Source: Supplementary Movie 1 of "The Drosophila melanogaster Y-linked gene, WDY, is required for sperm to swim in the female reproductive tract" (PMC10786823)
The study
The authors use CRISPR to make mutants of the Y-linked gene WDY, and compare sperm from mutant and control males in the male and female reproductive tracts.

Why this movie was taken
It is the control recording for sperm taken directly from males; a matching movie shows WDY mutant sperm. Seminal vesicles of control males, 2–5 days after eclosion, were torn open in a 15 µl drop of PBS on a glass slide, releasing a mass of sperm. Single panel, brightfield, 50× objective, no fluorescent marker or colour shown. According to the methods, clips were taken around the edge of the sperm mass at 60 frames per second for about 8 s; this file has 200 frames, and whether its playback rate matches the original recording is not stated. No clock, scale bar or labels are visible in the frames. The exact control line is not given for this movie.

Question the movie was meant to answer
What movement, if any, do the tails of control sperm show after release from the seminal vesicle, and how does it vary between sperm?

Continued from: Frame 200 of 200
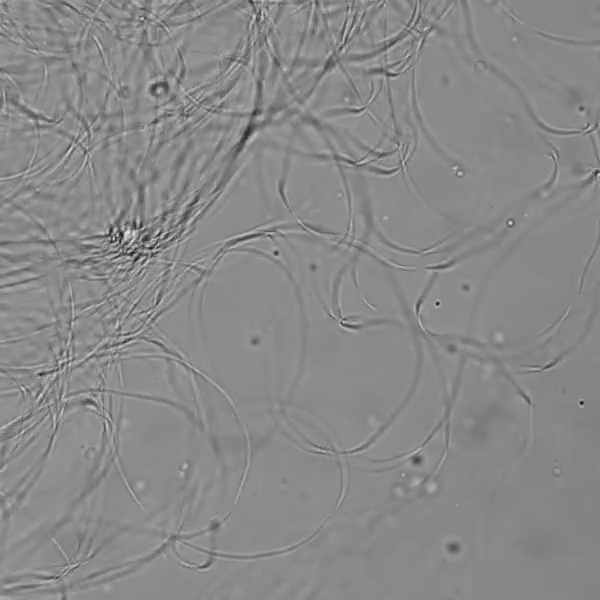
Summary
Control sperm from the seminal vesicle have self-powered tails: dynein slides axonemal doublets, and restraint turns sliding into bending. Their beating is evident by frame 16 and continues to frame 200, at two tempos. The outer hooked tail, the looped groups and the crowded strands repeat every six to ten frames. A tail in open buffer, its crossing neighbour, the broad arc and the loop below the dense node repeat about every three to four. If these are consecutive 60-per-second frames, that is about 6–10 Hz against 16–20 Hz; if 200 frames span 8 s, about 3–4 Hz against 7–8 Hz.

Free ends hook and straighten, looped groups alternate between trough and kink, and crowded strands gather and loosen (frames 56–123). In the hooked tail and the fast tail, bends run from the free end toward the mass.

A slower change is superimposed. A loop emerges below the dense node and enlarges (64–200) while particles near it hardly move, and the hooked tail's free end shifts outward about four times as far as the particle beside it (1–137). The dense node stays essentially in place, probably because entangled tails anchor one another.

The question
Control tails move: they bend rhythmically in PBS, without female fluids, throughout the clip. Frames 1–44 establish the cycling and 101–123 show it in crowded strands. Variation between tails is large, about twofold in rate, and also in amplitude: end hooks and kinked groups swing widely, the broad arc moves little in outline but flickers at the fast tempo, and one neighbouring pair hardly moves. Single tails vary too: the hooked tail's beats range from six to ten frames, and the fast tail slows slightly.

In other work, control sperm from seminal vesicles averaged 6.0 Hz and sperm from the uterus 15.0 Hz (PMC5765343). At 60 frames per second the slow tails here would resemble the former and the fast ones the latter, but the uncertain playback rate prevents a firm comparison.

Whole cells cannot be traced, so differences between segments may not all be differences between sperm, and a still segment need not belong to an immotile cell. The movie does not establish absolute frequency, which end of a cell is free, or free swimming, and without the mutant movie it says nothing about WDY's effect.

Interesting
First, neighbouring tails differ about twofold in rate (1–200). Some sperm may already be activated, or the slow ones may carry more load. The difference is clear; its cause is not. Isolated single sperm, and changed buffer viscosity, would separate the two. The two looped groups also fail to keep a fixed delay: the one in open buffer gains roughly a cycle on the one beside the bundle (147–195), which favours independent oscillators.

Second, bends run inward from free ends (clearest in the hooked tail, 24–139). If the free end is the tail tip, the wave is reversed; if it is the head end, the direction is the usual one. In females almost all sperm move tail first (PMC3098850). Inward waves should push a cell outward, and the hooked tail does move that way, although straightening of its shaft could contribute. A head marker would decide.

Third, the broad arc and the loop break and rejoin every three to four frames (1–44, 124–160). This regularity shows beating; bends leaving the focal plane or two overlapping ends could each produce the break. The loop's enlargement is clear, but whether tail slides through it or it uncoils is a guess. Fast multi-plane imaging of sparsely labelled sperm would settle both.

